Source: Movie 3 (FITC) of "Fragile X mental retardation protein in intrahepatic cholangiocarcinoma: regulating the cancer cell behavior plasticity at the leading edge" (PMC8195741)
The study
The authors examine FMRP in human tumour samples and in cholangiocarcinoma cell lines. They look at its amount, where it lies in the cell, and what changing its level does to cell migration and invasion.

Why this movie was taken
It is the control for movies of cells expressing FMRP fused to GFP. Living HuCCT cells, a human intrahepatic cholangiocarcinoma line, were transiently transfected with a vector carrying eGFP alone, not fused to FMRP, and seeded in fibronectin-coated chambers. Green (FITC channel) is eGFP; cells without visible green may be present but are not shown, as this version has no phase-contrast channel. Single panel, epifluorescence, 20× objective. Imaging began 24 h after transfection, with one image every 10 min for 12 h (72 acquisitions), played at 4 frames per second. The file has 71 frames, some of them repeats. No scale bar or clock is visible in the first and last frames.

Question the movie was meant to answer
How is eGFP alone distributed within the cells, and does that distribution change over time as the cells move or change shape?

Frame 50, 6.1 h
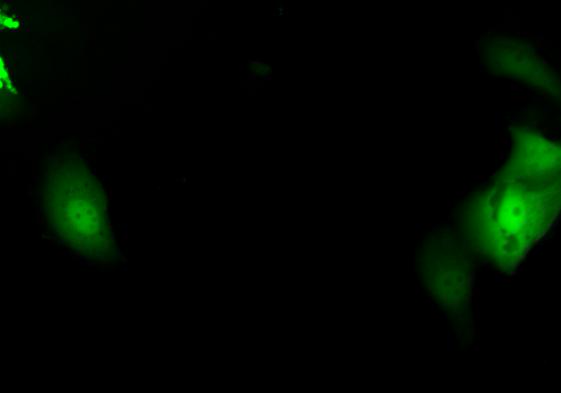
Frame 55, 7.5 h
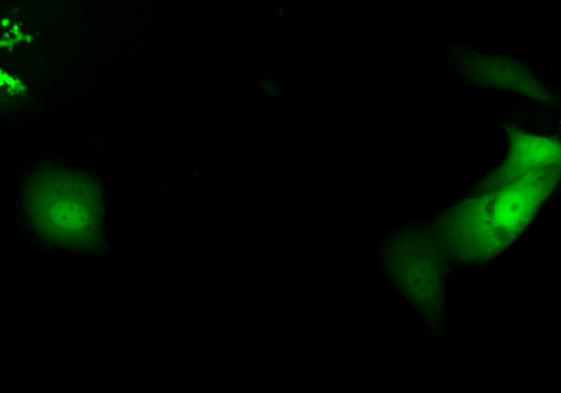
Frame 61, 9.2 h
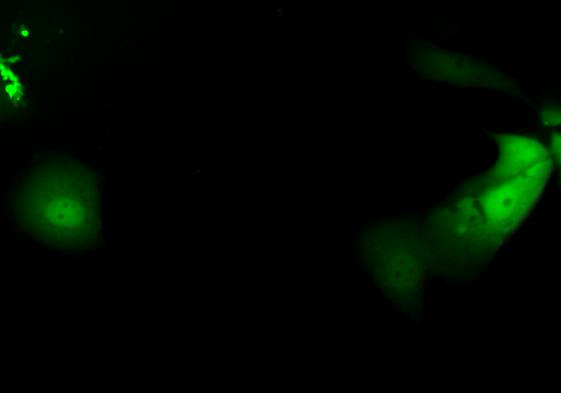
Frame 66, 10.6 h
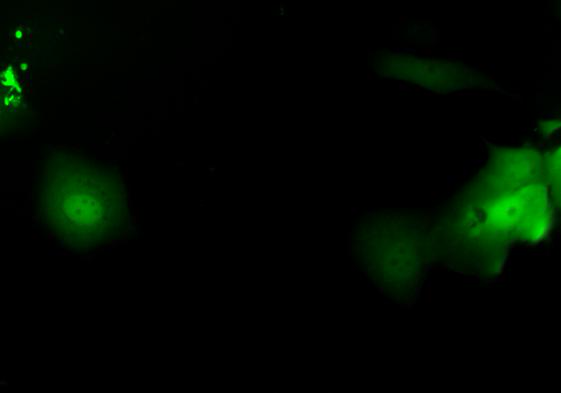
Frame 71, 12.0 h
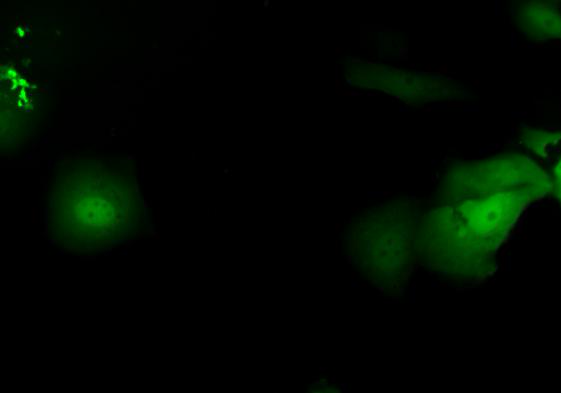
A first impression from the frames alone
A bright-rimmed lobe rises, is pulled in, and the front brightens afterwards. Frames: no bright rim at 10.0 h; an intense rim at 10.6-10.9 h; a bright mass beside the nucleus at 11.2 h while the front is dim; a smooth concave rear edge at 11.4 h; and a brighter, sharper front by 12.0 h. From the earlier notes, phase contrast shows an adjacent unlabelled cell rounding and becoming two. Established: rounding cells deform neighbours in epithelial layers. Inference: the order looks like cytosol displaced from a contracting rear toward the front, so a neighbour's division might redirect flow and protrusion in a migrating cell. It also matters for the control, because a freely diffusing protein shows strong edge signal without binding.

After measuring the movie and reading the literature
Dividing neighbour briefly dents a GFP-filled cell
In one case, while an unlabelled neighbour rounded up and divided, a green cell bulged and brightened against it for about half an hour and then lost the bulge, but the later brightening of its front only restored a level already seen before the division.

Two tests that the claim needs cannot be run here: a measure of cell height or a second volume marker, and a set of further divisions. What follows is one cell and one division.

A migrating eGFP-filled cell sits beside a flat unlabelled cell. In phase contrast the neighbour starts to round at frames 62-63, is a bright ball at 65-67, is two cells at 68, and respreads at 69-71. The division is therefore real. The frames are 10 min apart and all different, so frames 64-71 last 70 min, less than the reader's clock says.

The green cell changes in step. Its edge maxima stay between 101 and 181 for frames 47-64. At frame 65 it bulges into the ground that the rounding cell has left, and the edge beside the ball reaches 190, 220 and then saturation at 67-68. At cytokinesis the lobe collapses into a bright mass beside the nucleus. A daughter then fills the space, leaving a concave flank. A reference cell is flat through frames 62-67, so exposure is not the cause.

The simplest reading is height: soluble eGFP in a widefield microscope reports the thickness of the cell, and a cell squeezed against a stiff mitotic ball should be thick there. This is inference. Refraction by the ball may add to the rim.

The front half of the claim is weaker. The front's share of GFP was 0.39 at frame 57, had fallen to 0.29 by frame 61 before rounding, dipped to 0.21 at 68 and returned to 0.36 at 71; the fall and the return survive random shifts of the hand-drawn borders. Front area did not pass its pre-division value. Cytoplasm may flow back from the collapsing lobe, but redirected protrusion is not shown.

Several results count against even the modest reading. The traced total is not strictly conserved. The upper labelled cell spreads and dims meanwhile. The same cell carried bright edge lobes at frames 36-46 with no rounding neighbour seen touching it. A second eGFP cell touched a rounded cell at one corner and formed no lobe.

The source paper does not mention the event. Monolayers are known to contract towards a division and expand after it, and rounding cells push with nanonewton forces. What remains is a caution: an inert protein can look strongly edge-enriched for half an hour, so bright edges in FMRP-GFP cells need a volume marker.

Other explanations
1. Division drives cytosol forward and redirects protrusion (the reader's inference). For: from 68 to 71 front share rises 0.21 to 0.36 and rear share falls 0.32 to 0.22. Against: front as bright at 57-58, dimmed before rounding, and its area did not pass the pre-division value. Passive return of cytoplasm is possible; redirected protrusion is not shown. About 10%.
2. The cell's own cycle of bulging and spreading, coincident with the division. For: edge maxima 144-235 at frames 36-46, partly around vacuoles, when no rounding neighbour touched this cell in view (the cell was brighter overall and partly out of frame). Against: edge maxima stayed at or below 181 for frames 47-64, and the change matches rounding, cytokinesis and respreading in place and time. About 15%.
3. Optical effect of the round cell (lensing, out-of-focus light). For: the rim abuts the phase halo at 65-67. Against: at 68 the brightest mass is beside the nucleus and the outline itself changed. May add to the rim; about 5% as main cause.
4. Overlap with the upper labelled cell. Against: the rim is on the far side from their shared border.
5. True retention or binding of eGFP. Needs a volume marker; not tested; nothing calls for it.
6. Exposure or bleaching. Against: the reference cell is flat while the rim more than doubles.

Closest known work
Nearest: PMC4268690 (opened). Endothelial monolayer, 100 aligned divisions, phase contrast every 10 min: tissue contracts towards the division site before cytokinesis and expands from the daughters after. Same: neighbours move in, then out, on this timescale. Differs: averaged flow, not one neighbour's cytoplasm; another cell type. Left as new: only the view of the eGFP pattern inside one neighbour.
PMC4696517 (opened): rounding MDCK cells push pillars with 3-17 nN; daughters return to the confined space. Differs: pillars, not a labelled neighbour.
PMC3793869 (opened): apparent Dvl accumulation at cell ends matched rhodamine-dextran by ratio. Same caution; differs in cause (yolk exclusion, Xenopus).
PMC4650671 (abstract): cytosolic pressure in lamellipod protrusion. PMC7423972 (abstract): mitotic rounding review.

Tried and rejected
Repeated or spliced frames: none. Exposure, bleaching and drift: too small. Automatic nucleus tracking jumped to the bright mass at frame 68, so its sector values are not used. A cluster-wide mask mixed several cells, so borders were drawn by hand and then shifted at random to test them. A second eGFP contact with a rounded cell was found at frames 38-41: corner contact, no lobe.

